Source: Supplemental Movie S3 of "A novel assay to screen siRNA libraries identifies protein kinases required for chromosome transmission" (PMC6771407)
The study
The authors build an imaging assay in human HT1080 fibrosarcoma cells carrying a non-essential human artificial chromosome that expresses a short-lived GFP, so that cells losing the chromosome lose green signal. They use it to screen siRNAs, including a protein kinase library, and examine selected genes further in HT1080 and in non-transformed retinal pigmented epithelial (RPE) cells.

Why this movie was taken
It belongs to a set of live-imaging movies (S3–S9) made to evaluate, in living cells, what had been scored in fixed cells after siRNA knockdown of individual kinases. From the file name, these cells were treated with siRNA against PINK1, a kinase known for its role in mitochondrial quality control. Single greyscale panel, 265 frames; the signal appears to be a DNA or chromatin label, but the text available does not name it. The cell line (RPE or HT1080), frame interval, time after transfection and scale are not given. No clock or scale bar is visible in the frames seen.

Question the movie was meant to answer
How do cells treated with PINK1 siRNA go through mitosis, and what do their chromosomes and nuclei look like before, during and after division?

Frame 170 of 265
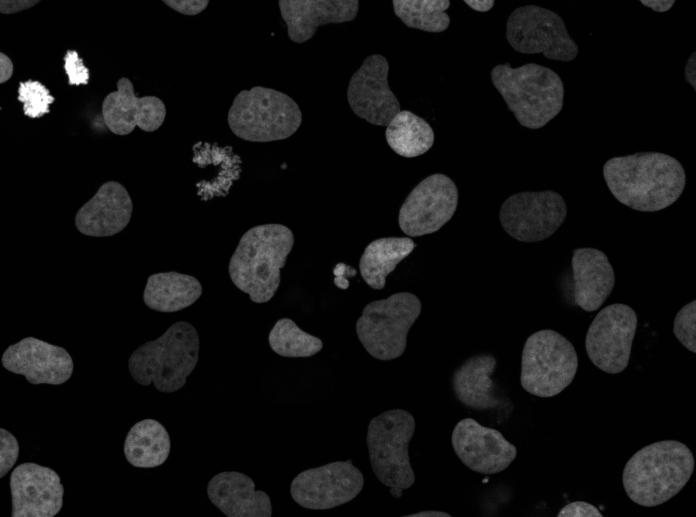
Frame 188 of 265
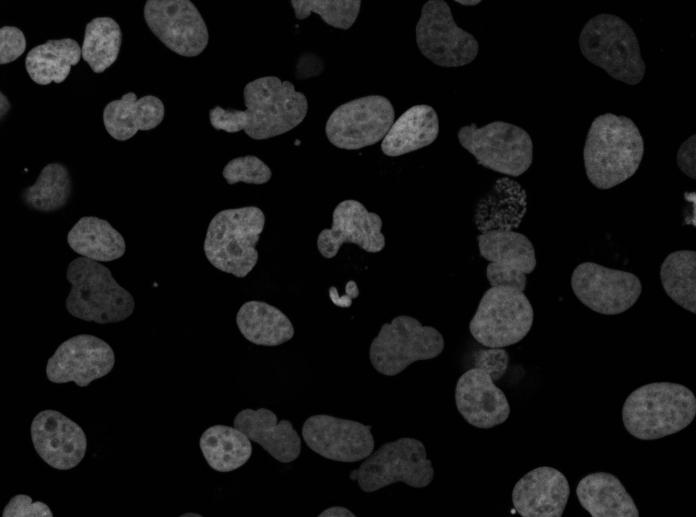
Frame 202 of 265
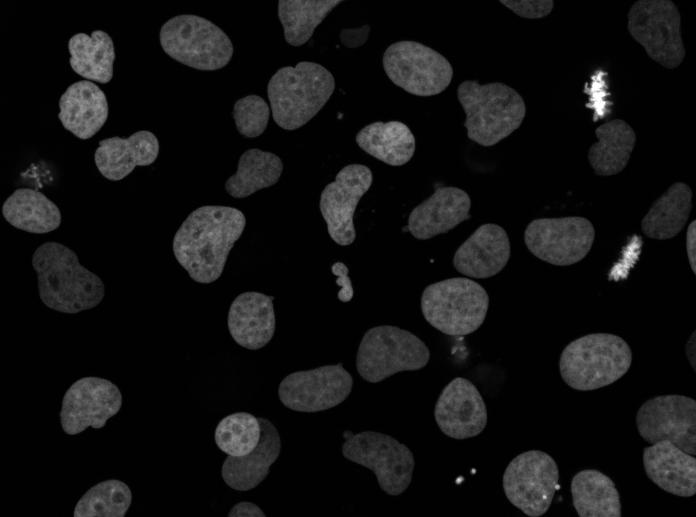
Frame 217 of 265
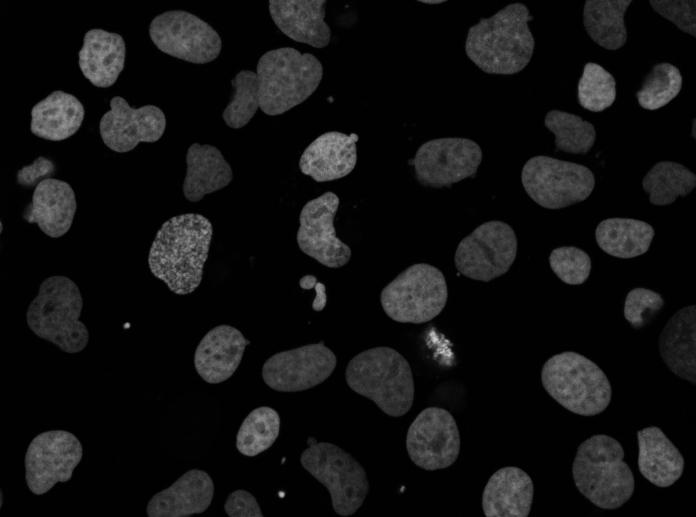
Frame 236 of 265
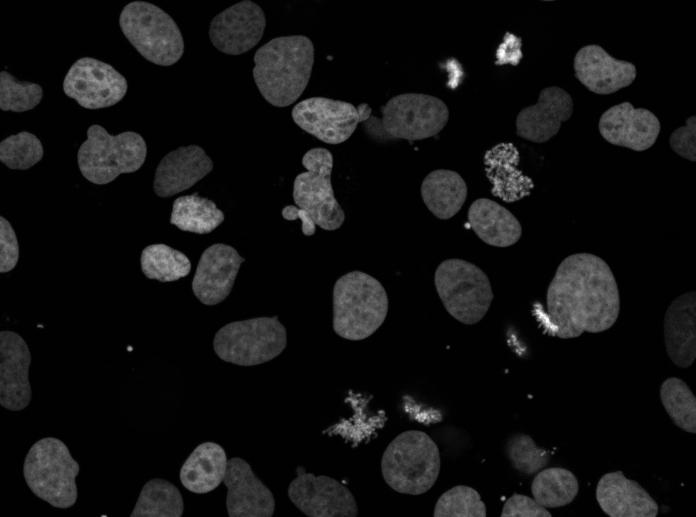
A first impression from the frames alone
The nucleus that grows a necked bud is probably the 'normal' sister of the missegregated division. Seen: on the sampled frames the brighter oval daughter can be followed from frame 159 through 166, 174, 182, 188, 197 and 204 to the nucleus that shows a bud by 212 and a narrow neck by 257-265. The other daughter becomes curved and multilobed, so both products end up misshapen. The notes treat the bud as unrelated evidence for budding in interphase. Inference: the bud may be a delayed result of bad segregation, from an imbalanced genome, a trapped chromosome or a local lamina gap left at envelope assembly, so it should not count as independent evidence that interphase lobing has nothing to do with mitosis. The sister looked smooth for about 40 frames first, so the defect, if linked, is latent.

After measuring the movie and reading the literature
Sister of a faulty division later buds
Followed frame by frame, one nucleus that grows a necked bud is a daughter of a division that left chromosomes behind, but two sister nuclei from an apparently clean division in another movie also budded, so the faulty division cannot be named as the cause.

What is missing comes first. The claim that a bad division causes the later bud needs bud rates in many faulty and clean divisions, a lamin label, depth sections and chromosome identification. None could be run here, and the one comparison I could make goes against it.

What is seen: the first reader identified the right nucleus. In 1 central division the plate carries a misaligned arm, and at frames 154-155 chromosomes are stranded between the sets and form separate micronuclei. The upper daughter can be followed through every frame from 159 to 265; where it presses on an oval neighbour, the two remain distinct. A faint spot appears at its edge at 210, is sharp by 212, and by 261-265 is about six times larger in section and necked, though its area fluctuates. The other daughter is lobed by about 182. Both products end misshapen.

Two details qualify the report. This sister was not wholly normal: it trailed a chromatin thread at 157-160. Nor was it featureless: a notch showed at about 192-199. Texture tracking places the notch roughly within 25 degrees of the later bud, but places the thread 25-46 degrees away with poor registration. The first is suggestive; the second is not evidence.

What is untested: cause and mechanism. In the STK38 movie, 2 of 2 sisters from 1 division with no visible laggard became necked about 90-105 frames later, although one focal plane could hide a laggard. In the PINK1 movie 1 of 8 other usable daughters had a necked bud, and several were notched or lobed; not every parent division was confirmed clean. The bud's DNA signal, 0.64-1.03 of the body, is higher than the half reported for typical blebs, so a small hidden micronucleus or a bud rotating into focus remains possible. Flagged protrusions were rarer in the control movie (1.0% versus 4.1-7.1%), but that rests on one movie per condition and a detector that misses this bud in most late frames.

A modest point survives: this nucleus should not be cited as showing that misshaping is independent of mitosis, nor as showing the reverse. The source paper reports lagging chromosomes and micronuclei; the passages and Figures 6-8 examined do not describe daughter budding. The nearest work opened, PMC13761373, already shows blebs arising from normally shaped nuclei within about 12 hours of mitosis. What remains new is one tracked lineage.

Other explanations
(1) Delayed effect of the faulty division (trapped chromosome, envelope gap, imbalanced genome), about 30% as a contributor. For: 2 of 2 daughters end misshapen; chromatin tail at 157-160. Against: in STK38, 2 of 2 sisters of a visually clean anaphase (frame 147) are notched and then necked about 90-105 frames later (P and Q overlaps fall below 0.5 at a few frames, bridged by eye). In this movie 1 of 8 other usable daughter tracks (A1 to about 220, A2, B2, C2, D1, D2, D3, F1) had a necked bud, D3, and several of the rest are notched or lobed; I did not verify that each parent division was clean, and D3's began before the movie. 1 of 1 against 1 of 8 decides nothing.
(2) Bud already present and rotated into focus, about 20% (compatible with 1). For: blur at 210-211, fluctuating area. Against: not seen in any earlier frame.
(3) Small division-left micronucleus touching or joining, about 10%. For: bud DNA signal nearly equal to the nucleus at 212. Against: the visible micronuclei stay by the lower sister to about 248 and remain separate from this nucleus to 265.
(4) General siRNA or transfection effect on nuclear shape, about 45%, compatible with the best explanation. For: 4 of 4 siRNA movies flag above the 1 control. Against: one movie per condition, and the control has smaller nuclei and very different brightness.
(5) Identity swap, <2%.

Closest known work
Nearest opened: PMC13761373. Live NLS-GFP mouse fibroblasts; blebs form from normally shaped nuclei in interphase, typically within 12 h of mitosis. Same: delayed bud on a mostly smooth daughter. Differs: in the passages read, not sorted by faulty versus clean division. Also opened: PMC3206950, live interphase budding with a chromatin stalk and broken lamin B1, in cells with double minutes. Abstracts only: PMC11883270 (bleb DNA about half of body; differs from 0.64-1.03 here) and PMC10322708 (heritable effects of micronuclei and bridges). Left as new: one lineage, from a visible chromosome-stranding anaphase to a bud on the sister away from the micronuclei. No direct match in four searches (34, 35, 36, 40), which is weak evidence of absence.

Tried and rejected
Identity swap (none). Rotation tracking from tail to bud (inconclusive). Automatic bud detector: finds this bud in 6 of 18 sampled frames 214-265 (214-226 and 244) and misses it otherwise, so its rates are comparative at best and not a count of buds. Daughter tracks C1, D4 lost, F2 not a daughter, B1 switched, A1 switched after about 226. A third STK38 nucleus, R, was already knobbed at about 175-181, soon after a bright condensed stage at 163; its division was not examined and it is not counted. All 40 tool calls were used, so no further division could be scored and IRAK1 and PNCK were not opened.

